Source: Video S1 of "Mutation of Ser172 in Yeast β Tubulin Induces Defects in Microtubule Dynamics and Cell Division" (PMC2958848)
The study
The authors replace Ser172 of Tub2p, the only β tubulin of the budding yeast Saccharomyces cerevisiae, with alanine (S172A, "SA") or with glutamate (S172E, "SE", meant to mimic phosphorylation), and test what this does to microtubules, nuclear positioning and cell division.

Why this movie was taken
It is part of the live imaging of spindle position in pre-anaphase cells. Left panel: wild-type β tubulin (WT); right panel: SA mutant. Both carry a plasmid expressing GFP-Tub1p (α tubulin), shown in greyscale, which labels microtubules; the bright bar is the spindle inside the nucleus. Cell outlines are not marked. Living cells were kept at 30°C; five focal planes 0.5 µm apart were taken at each time point (how they were combined for this movie is not stated). One frame every 30 s for 60 min; the printed clock runs from 0 to 3600 s. Scale bar 3 µm.

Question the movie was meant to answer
How does the spindle move over time in each cell, and does this differ between WT and SA?

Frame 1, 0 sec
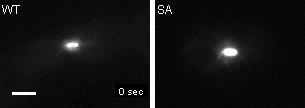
Both cells have built a short bipolar spindle and have not begun anaphase elongation: the GFP-Tub1p bar measures about 1.6 µm in WT and 2 µm in SA, blur and saturation included. In budding yeast, the spindle forms inside an intact nuclear envelope between two spindle pole bodies embedded in it. Short kinetochore microtubules from each pole hold the chromosomes, and a few interpolar microtubules overlap at the centre. Both bars are too saturated to show how tubulin is distributed between the poles.

The poles also nucleate cytoplasmic astral microtubules. Known work shows that these move the nucleus to the bud neck and align the spindle, first through Kar9-guided capture and transport along actin, then through dynein pulling from the cortex. Both need plus ends that grow, shrink and contact the cortex, so a β-tubulin change affecting dynamics or motor binding could alter spindle movement. Ser172 lies close to the nucleotide-binding region, making this plausible.

In SA, a faint astral microtubule slants from one pole into the mother; in WT, an even fainter one points from the mother-side pole into the mother. Unpolymerised GFP-Tub1p dimly fills the cytoplasm and shows each cell as a mother with a smaller bud. Both spindles lie in the mother, roughly along the mother-bud axis, with centres about 1-1.5 µm from the neck. One frame says nothing yet about motion.

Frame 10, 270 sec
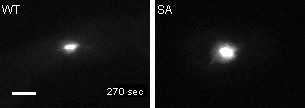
Both spindles are holding at pre-anaphase length on the mother side of the neck while their astral microtubules turn over around them. Neither bar elongates, and each centre shifts only about 0.3-0.4 µm net in 270 s, with slight rocking of the axis. This is probably the balance of brief cytoplasmic pushes and pulls on the poles, without a sustained pull moving either nucleus.

In SA, the short astral microtubule at the mother-side pole is lost from view by 90 s, while the neck-side pole shows a faint one at 60 s that soon disappears. From 120 s a longer fibre extends into the mother and remains visible to 270 s, joined by a short one at the neck-side pole from 240 s. S172A tubulin therefore still builds astral microtubules that appear to change within a minute, although fibres leaving the focal planes could mimic shrinkage. WT shows a fibre pointing into the mother at 30 s and faint ones from both poles at 120 s.

The SA bar looks rounder with a broader halo from 210 s, more likely tilt or defocus than spindle collapse. So far, the two cells do not differ clearly in spindle movement.

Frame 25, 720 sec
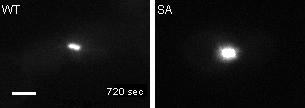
The WT spindle is now being shuttled to and fro as a unit near the bud neck, while the SA spindle moves less. The WT bar travels about 0.8 µm deeper into the mother by 480 s, returns toward the neck by 570 s, stays there at 660 s, then starts back by 720 s. Its axis also swings roughly 35° by 630 s and partly recovers, without elongating. Anaphase forces are therefore not driving this; cytoplasmic forces on the poles probably are.

WT astral microtubules at first appear on the side toward which the spindle next moves: the mother-side pole at 360 s, then the bud-side pole, strongest at 480 s, before the return. This fits alternating cortical pulling, probably by dynein. However, both poles carry fibres at 450 s and again around 600-690 s, so a visible fibre does not by itself show which pole is being pulled.

In SA, the mother-side fibre fades after 360 s and the neck-side pole extends one toward the bud from about 420 s, clearest around 510-570 s and gone by 660 s. The spindle drifts about 0.4-0.5 µm toward the neck by 660 s, then partly returns. S172A microtubules thus still turn over, but here produce smaller excursions; one cell each is weak evidence.

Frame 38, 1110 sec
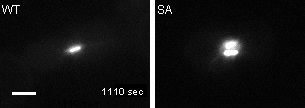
The WT spindle first makes one small excursion and return, then pivots more than it travels, and its SA counterpart stays nearly in place. The WT bar moves about 0.4 µm further into the mother by 810 s, slips back about 0.7 µm toward the neck in the next 30 s, and swings roughly 45° between 750 and 960 s, then roughly holds that orientation. It stays about 1.6 µm long, so cytoplasmic forces on its poles are probably turning the whole nucleus or the spindle within it. From 900 s a faint astral microtubule lengthens from the mother-side pole to about 3 µm, almost along the spindle; none is clear on the bud side.

In SA, astral microtubules are visible at both poles by 990 s, about 2 µm into the mother and 1 µm toward the neck; the longer persists at 1110 s. The spindle moves about 0.4 µm toward the neck by 840 s, then only about 0.3 µm by 1050 s, so pulls may be balanced or cortical coupling weak.

The two parallel SA bars at 1110 s are probably one spindle caught at two positions while the focal planes were taken, not splitting or anaphase: the faint outline of the bud shifts the same way in that frame. Such overlap may also explain some of the earlier rounding attributed to tilt or defocus.

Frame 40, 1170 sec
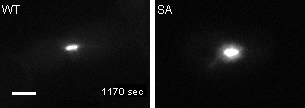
The WT spindle makes another short run along its axis, while the SA spindle stays in place beside a persistent astral microtubule. The WT bar hardly moves until 1140 s, then travels about 0.4 µm by 1170 s, and its axis turns roughly 10° over the minute. Its length is unchanged, so this is still pre-anaphase positioning. A faint WT astral fibre lies behind the moving spindle, with none clearly resolved ahead. This weakens the earlier link between visible fibres and the direction of pull: this fibre could be pushing on the cortex, or an unresolved one ahead could be pulling.

SA is a single bar again by 1140 s, within about 0.1 µm of one of the two earlier images, supporting the double-exposure reading. The brief 1 µm sideways offset was probably movement of the cell or stage. S172A tubulin keeps its long astral microtubule on the same slant, perhaps slightly longer, without detectable spindle displacement. Contact alone may not produce a productive pull, but cortical attachment cannot be seen here.

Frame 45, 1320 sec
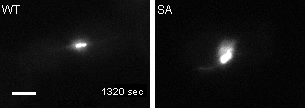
Both spindles are now being moved away from the bud neck, and the SA spindle makes its clearest excursion so far. The SA astral microtubule lengthens to about 3 µm, mostly by 1200 s, and its tip then creeps outward until it lies near the edge of the mother. The spindle drifts about 0.4 µm toward it by 1290 s. In the next 30 s it shifts perhaps 0.3-0.5 µm more and swings about 40° or more, bringing the microtubule-bearing pole to the front, while the fibre bends. A leading pole and a curved fibre fit dynein pulling a microtubule that slides along the mother cortex. The haze behind the bar is probably a displaced image from movement during the focal series, since the faint cell outline shifts too, so the displacement is uncertain, but the turn and bend are not simple cell drift. S172A microtubules can therefore probably transmit a pull, which weakens my earlier suggestion of poor coupling.

The WT spindle stays still until 1230 s, then advances about 1 µm into the mother, most of it after 1290 s. A clear astral fibre trails back toward the bud, and a fainter one reaches ahead into the mother, so either a push from behind or a pull from ahead is possible. Neither spindle elongates, so both remain pre-anaphase.

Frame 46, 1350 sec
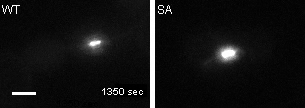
The WT spindle now makes its longest run so far, deeper into the mother and away from the bud neck, while the SA spindle recoils from its excursion. The WT bar continues in the same direction along its axis, covering about 1.8 µm in 30 s, and turns only slightly. It remains about 1.5 µm long, and the faint outline of the cell hardly moves, so the nucleus is probably being hauled as a unit, without anaphase elongation. That speed, about 3.6 µm/min, exceeds the growth of about 1.6 µm/min and shrinkage of about 2.8 µm/min measured for pre-anaphase yeast astral microtubules (PMC6022761). This favours cortical dynein pulling the leading pole along the mother cortex over pushing from behind. A very faint fibre lies ahead in the mother, while the one trailing toward the bud is now harder to see.

The SA spindle shifts about 0.3-0.5 µm back toward the neck and rotates toward its earlier orientation. Its astral microtubule is now fainter, straighter and apparently shorter, about 2-2.5 µm. Loss of cortical contact followed by shrinkage would fit, though part of the fibre may be out of focus. S172A tubulin thus probably supported a pull that was not sustained.

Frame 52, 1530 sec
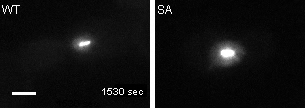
The WT spindle is now being driven back and forth along its axis between the mother's interior and the bud neck, while the SA spindle only rocks in place. The WT bar slips about 0.4 µm toward the neck by 1380 s, runs about 1.2 µm deeper into the mother by 1410 s, holds for a minute some 5 µm from the neck, then retreats about 2 µm toward it between 1470 and 1530 s. It turns roughly 15° at 1500 s, then turns back, and stays about 1.5 µm long, so it remains pre-anaphase. Reversals after a pause suggest that opposing cytoplasmic pulls take turns, probably as one pole's astral microtubules lose cortical dynein and the other's engage. A faint fibre reaches ahead into the mother at 1380 s, before the deeper run, which fits a pull from that side but does not prove it.

In SA, the mother-side astral microtubule persists and bends at 1410 s as the spindle shifts about 0.35 µm and tilts briefly; it weakens but is still faintly visible at 1530 s. The neck-side pole shows a roughly 1 µm fibre at 1470-1500 s, barely visible by 1530 s. S172A microtubules therefore still appear and disappear, yet net displacement is negligible: pulls may be brief, weak or balanced.

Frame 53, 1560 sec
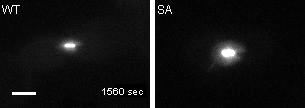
The WT nucleus is being hauled again, this time to the bud neck: its spindle moves about 1.8 µm, mostly along its axis, in 30 s, bringing its centre within about 1 µm of the neck and its leading pole almost into it. The SA spindle shifts only about 0.1 µm. The WT bar turns roughly 10-15° but stays about 1.5 µm long, so this is still nuclear positioning before anaphase. The run again reaches about 3.6 µm/min while the faint cell outline stays put, so cell movement does not explain it; cortical dynein pulling the leading pole from the bud side is the likeliest driver. Short, faint extensions, probably astral microtubules under 1 µm long, now lie at both WT poles, so their presence alone does not reveal which one bears the load.

In SA, faint astral microtubules lie at both poles, reaching about 2 µm into the mother and 1 µm toward the neck. S172A tubulin thus has microtubules on both sides without net movement, consistent with weak, unengaged or balanced pulls, which this frame cannot separate.

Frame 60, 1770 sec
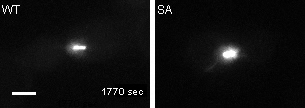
The WT nucleus is first held in the bud neck, then hauled back into the mother. Its spindle slips about 0.5 µm onward by 1590 s, hardly moves until 1680 s and by 1710 s is centred in the neck, so one pole probably lies in the bud. Pre-anaphase spindles are known to move through the neck when dynein pulls on them (PMC6080947). It then reverses, covering about 0.8 µm and then 1.2 µm in consecutive 30 s intervals, after only small rocking of its axis. A faint fibre reaches into the bud at 1680-1740 s and a short extension lies at the mother-side pole at 1740 s, so microtubules are present on both sides and the mother-side pull has probably won. The bar looks slightly longer at 1770 s, with its haze lagging behind; movement during the focal series explains this better than anaphase onset.

In SA, one astral microtubule persists in the mother throughout, lengthening by roughly 0.4 µm while its tip moves to a slightly shallower slant. The spindle moves only about 0.3 µm, toward the neck rather than that tip. S172A tubulin thus sustains a long, swivelling microtubule without an effective pull, perhaps because its cortical engagement is weak or opposed.

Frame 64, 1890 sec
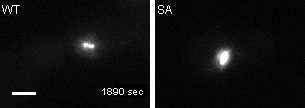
The WT nucleus keeps being shuttled between the neck and the mother's interior, while the SA nucleus is finally displaced in one short, turning step. The WT spindle slips back about 0.7 µm toward the neck by 1800 s, regains about 1.0 µm into the mother by 1830 s, nearly pauses, then advances another 0.7 µm by 1890 s, some 3 µm from the neck, tilting roughly 10°. It is still about 1.5 µm long, with two bright halves at 1890 s, so cytoplasmic pulls are probably alternating before anaphase.

In SA, both poles carry astral microtubules at 1830 s, about 2 µm into the mother and 1 µm toward the neck, and the spindle hardly moves until then. It drifts about 0.4 µm by 1860 s, then shifts about 0.6-0.7 µm toward the longer, mother-side fibre, away from the neck, and swings roughly 45°. That fibre shortens and fades while its far end stays roughly in place, which fits a tip held at the mother cortex as the microtubule shrinks or slides, though defocus could mimic shortening. This supports S172A microtubules transmitting intermittent pulls, so my suggestion of weak engagement cannot apply throughout.

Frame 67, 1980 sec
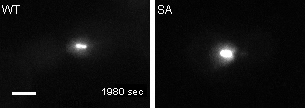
Both nuclei are still being moved before anaphase, WT in steps back toward the neck and SA mainly by turning. The WT spindle travels about 0.5 µm toward the neck by 1920 s, pauses until 1950 s, then covers about 0.5 µm more the same way. It rocks by 10-15° and stays about 1.5 µm long, so this is probably intermittent cytoplasmic pulling; no WT astral microtubule is clear enough to assign it to a pole.

The SA spindle backs off from the mother-side fibre it had approached, shifting about 0.5 µm toward the neck and swinging roughly 45° by 1920 s. It then stays almost in place while turning some 40° further in the same sense. Very faint astral microtubules remain on two sides, and by 1980 s the axis roughly points along the one directed toward the neck and bud. Release of the mother-side pull, followed by alignment under load at the other pole, would fit. S172A tubulin thus again supports a short-lived displacement; the slightly shorter, rounder bar is probably tilt or defocus.

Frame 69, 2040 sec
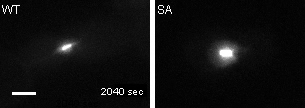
The WT nucleus is hauled back to the bud neck and then turned, while the SA nucleus stays parked. The WT spindle covers about 1.3 µm toward the neck by 2010 s, then only about 0.5 µm more by 2040 s, when its centre lies about 0.3 µm from the neck. Its axis swings roughly 30° in total, continuing to turn as travel slows. Its length stays near 1.5 µm, so it is still pre-anaphase. By 2040 s WT carries a short astral microtubule at each pole, both nearly in line with the spindle. Tension on both poles would tend to produce that alignment, so a fast pull from the bud side, probably by dynein, may now be met by opposing load from the mother. Entry into the narrow neck could also explain the slowing.

In SA, the spindle moves only about 0.1 µm or less. One astral microtubule still points toward the neck, roughly along the spindle axis, and the mother-side one becomes hard to see by 2040 s. The alignment under load I suggested at 1980 s thus brings no net movement here; the pull may be weak, balanced or absent.

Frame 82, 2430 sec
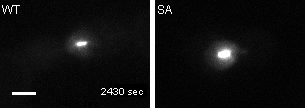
The WT nucleus is held at the bud neck for more than five minutes, then hauled back into the mother, while the SA spindle pivots nearly on the spot. The WT spindle wanders only about 0.4-0.8 µm until 2370 s, its centre staying within about 0.5 µm of the neck, and rocks by up to 25° with short astral microtubules often at one or both poles, nearly in line with it. This fits the opposing loads suggested at 2040 s, with one pole facing the bud and one the mother. It then covers about 2.2 µm by 2430 s, led by the mother-side pole, so that side's pull has probably won. Its length stays near 1.5 µm, still pre-anaphase.

The SA spindle swings roughly 80-90° by 2100 s, then turns back by 2310 s; its centre stays within about 0.3 µm. Around 2100-2160 s astral microtubules extend both into the mother and toward the neck, and the partly turned axis at 2160 s supports real rotation. Off-axis forces at opposite poles could turn it with little net displacement. The mother-side fibre then fades and the neck-side one remains, about 1 µm long, without hauling the spindle. S172A microtubules thus probably transmit torque, but here not sustained one-sided transport.

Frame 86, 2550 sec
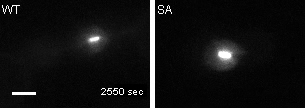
The WT nucleus is still being shuttled along the spindle axis and is carried deep into the mother, while the SA nucleus stays parked beside one persistent astral microtubule. The WT spindle advances about 1.1 µm by 2460 s, slips back about 0.7 µm toward the neck by 2490 s, then regains about 0.5 µm and a further 0.8 µm by 2550 s, some 4 µm from the neck. It tilts only about 10° and stays about 1.5 µm long, so it remains pre-anaphase. The opposing pull probably won briefly before the first resumed. An astral microtubule over 2 µm long reaches ahead of the leading pole toward the far side of the mother, clearest at 2520 s, and is probably the one under load, though its cortical contact is unseen.

The SA spindle moves only about 0.1 µm and turns some 25-30° by 2460 s, then roughly holds. Its faint microtubule ends near the bud neck at both 2430 and 2550 s. A plus end held there would fit: in other work, microtubule ends reaching the neck are captured by the actin-binding protein Bud6, which steadies the spindle nearby (PMC3983083). Equal growth and loss between frames would fit too. S172A tubulin thus keeps a microtubule without hauling the nucleus.

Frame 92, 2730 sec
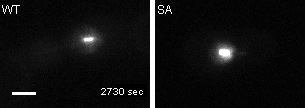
The WT nucleus is now moved back and forth in smaller steps inside the mother, while the SA nucleus stays beside its persistent astral microtubule. The WT spindle drifts about 0.5 µm toward the neck by 2640 s, springs back the same distance by 2670 s, then retraces its path and goes further, covering about 0.4 µm in each of the last two intervals. It turns only 10-15°, early on, and stays about 1.5 µm long, still pre-anaphase. Cytoplasmic pulls probably still alternate without a sustained run. A faint fibre still points into the mother at 2580-2640 s, before the spring back, and a short extension lies at the neck-side pole by 2700 s; each fits a pull from its side but is too faint to prove it.

The SA spindle creeps about 0.2 µm sideways and barely turns. Its fibre, hard to see at 2610 s but clear again from 2640 s, still ends near the bud neck, with the tip almost fixed. This steadiness since 2550 s makes a plus end paused or held at the neck likelier than balanced growth and loss, although successive fibres remain possible. The SA halo tightens abruptly at 2640 s, probably from a focus shift rather than microtubule loss.

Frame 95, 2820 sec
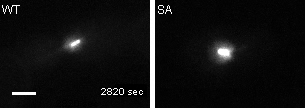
The WT nucleus is held for a minute while its spindle turns, then hauled toward the bud, and this time the microtubule probably responsible can be seen. The WT spindle moves only about 0.3-0.4 µm in total by 2790 s, while its axis swings roughly 15°. A faint astral microtubule then extends several micrometres ahead of the leading pole, through the neck and well into the bud, nearly in line with the spindle. In the next 30 s the spindle covers about 1.6 µm toward it and turns some 10° further, staying about 1.5 µm long and so still pre-anaphase. Alignment followed by a fast run toward the neck fits tension building on that pole before dynein in the bud hauls the nucleus, though the fibre's cortical contact is unseen.

The SA spindle shifts only about 0.1 µm. Its faint microtubule stays near 2 µm long but swivels roughly 10-20°, carrying its tip sideways near the neck. This weakens my reading of a fixed plus end. Yeast astral microtubules are known to pivot about the pole, driven largely by Kar9 and myosin (PMC3983083), so this swing need not mean dynein sliding, and it brings no effective pull.

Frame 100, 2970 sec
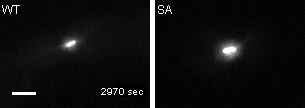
The WT nucleus is hauled back to the bud neck, stalls there and then drifts into the mother, while the SA nucleus at last follows its swivelling astral microtubule toward the bud. The WT spindle covers about 1.1 µm by 2850 s and 0.4 µm more by 2880 s, when its centre is about 0.2 µm from the neck, then returns about 1 µm over 90 s, staying about 1.4 µm long and rocking by 10° or less. Both poles carry astral microtubules from 2850 s. During the return, the mother-side one is short, while the one trailing into the bud becomes visible over 2 µm or more by 2970 s. This return is slow enough for growth against the bud cortex to contribute, so pulling is not the only explanation.

In SA, the fibre swings about 40° between 2850 and 2970 s, its tip sweeping some 2 µm from near the neck into the bud. The spindle barely moves until 2910 s, then shifts about 0.6 µm toward the neck and turns roughly 25-35° the same way. A plus end carried into the bud by Kar9 and myosin, or sliding along its cortex under dynein, would fit, so the ineffective swivelling seen at 2820 s probably became a modest pull. S172A microtubules again seem able to transmit force.

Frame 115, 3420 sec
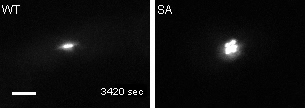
The WT nucleus makes one more excursion into the mother and is then held at the bud neck, while the SA spindle only pivots. The WT spindle barely moves until 3060 s, advances about 1.1 µm by 3090 s, partly sideways, as its axis tilts 15-20° by 3120 s, then returns past its start, covering about 1.7 µm by 3270 s. Its centre then stays within about 0.5-0.9 µm of the neck until 3420 s, while its axis settles to about 35° from its 3120 s orientation. Astral microtubules extend from both poles in this final phase, nearly in line with the spindle, supporting opposing loads that align and hold it. At about 1.4 µm long, it is still pre-anaphase.

In SA, the astral microtubule reaching into the bud persists to about 3330 s, over roughly 2 µm, and a second one appears at the other pole around 3180-3210 s. The spindle keeps the ground gained by 2970 s but is hauled no further. The axis then swings about 35-40° by 3270 s and back by 3360 s, with the centre shifting at most 0.5 µm, so S172A microtubules probably still transmit torque. The doubled bars at 3030 and 3420 s resemble the 1110 s frame, and the bud outline shifts with them, making displacement between focal planes likelier than spindle breakage.

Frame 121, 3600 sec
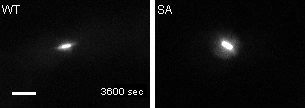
The WT nucleus stays held at the bud neck until the end, while the SA nucleus makes one last short, turning step within the mother. The WT spindle drifts about 0.3 µm away from the neck by 3510 s and slips back about 0.5 µm, rocking 10° or so, to finish about 0.3 µm from it. Its astral microtubules extend from both poles, clearest at 3570 s and nearly in line with the axis, supporting balanced opposing loads from bud and mother.

SA shows a single bar again by 3450 s, so 3420 s was not spindle breakage. It drifts about 0.3 µm from the neck and turns only slightly until 3570 s, when a very faint astral microtubule slants from the mother-side pole, reaching about 2-3 µm. By 3600 s the spindle has shifted about 0.5 µm roughly toward it and swung about 40°, bringing that pole forward; the fibre is no longer resolved. A brief cortical pull would fit.

Neither spindle elongated during the hour, perhaps through a checkpoint, an imaging delay or a deliberate arrest. In these two cells, WT made longer, repeated runs between neck and mother, whereas S172A stayed in the mother near the neck and mostly pivoted, with small displacements. S172A microtubules probably transmit force but rarely sustain transport; one cell each cannot establish this.

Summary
Before anaphase, each nucleus carries a short bipolar spindle, while astral microtubules outside it probably transmit pushes and cortical pulls to the poles. Faint cytoplasmic GFP-Tub1p outlines a mother and bud in both cells. Neither spindle elongated in 3600 s; WT stayed near 1.3-1.7 µm apart from one motion-blurred frame.

The WT nucleus first stayed about 1-2 µm from the neck, with small excursions and pivots. From 1320 s it shuttled between the mother's interior, up to 5 µm away, and the neck, with steps of about 1.8 µm per 30 s at 1350 and 1560 s. It was held at the neck at 1590-1710, 2040-2370 and 3210-3600 s, often with microtubules at both poles. At 2790 s a microtubule crossed the neck into the bud before a run that way. Alternating then balanced pulls from mother and bud, probably by dynein, would fit.

S172A tubulin built astral microtubules that appeared, faded and swivelled, some remaining visible for minutes. Its spindle stayed in the mother, roughly 1.3-2.4 µm from the neck. It mostly rocked or pivoted, with brief turning steps into the mother near 1320, 1890 and 3600 s and toward the bud at 2910-2970 s. The bent microtubule and leading pole at 1320 s best support a transmitted pull, though motion during the focal series blurs that frame.

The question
Yes for these two cells: the spindles move differently. WT travels along its axis, reversing and pausing (1350, 1410, 1530, 1560, 1770, 2430, 2820 s); its centre ranges over about 5 µm and reaches the neck. SA mainly turns near one place (2040-2310 s), with short steps; its positions at 1890 and 3600 s differ by about 1.6 µm, and its centre never reaches the neck. The mean step per 30 s is about 0.37 µm in WT and 0.17 µm in SA. End-to-end displacement is similar, just under 1 µm, so the difference lies in the path. Cell outlines move only a few tenths of a micrometre, so drift does not explain the WT runs, but it does contribute to small SA shifts and doubled frames. One cell per genotype cannot attribute the difference to S172A.

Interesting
1. SA astral microtubules often persist without displacing the nucleus (1590-1770, 2430-2820 s). In the second period the tip stays near the neck, so capture there could hold it. Alternatively, S172A may slow plus-end dynamics or weaken dynein engagement; low to moderate confidence. Measure growth, shrinkage and pauses in many cells, image labelled dynein with cortical and neck markers, and compare with *dyn1Δ* and *kar9Δ*.

2. The SA spindle swings about 80-90° around 2100 s while its centre stays within about 0.3 µm. Off-axis or opposing forces could rotate the nucleus without hauling it. I am fairly sure of rotation, unsure of cause. Fast three-dimensional imaging of both poles and the nuclear envelope, with laser cutting of one astral microtubule, would test this.

3. Both cells remain pre-anaphase for an hour, which is long for budding yeast at 30°C. They may have been arrested on purpose, as in hydroxyurea assays of spindle movement (PMC6080947); otherwise light damage, GFP-Tub1p or a spindle assembly checkpoint delay could contribute. Its sharing by WT argues against S172A as the sole cause. The hold is clear, its cause is not. If no arrest was used, vary light dose, follow securin (Pds1) and delete *MAD2*.

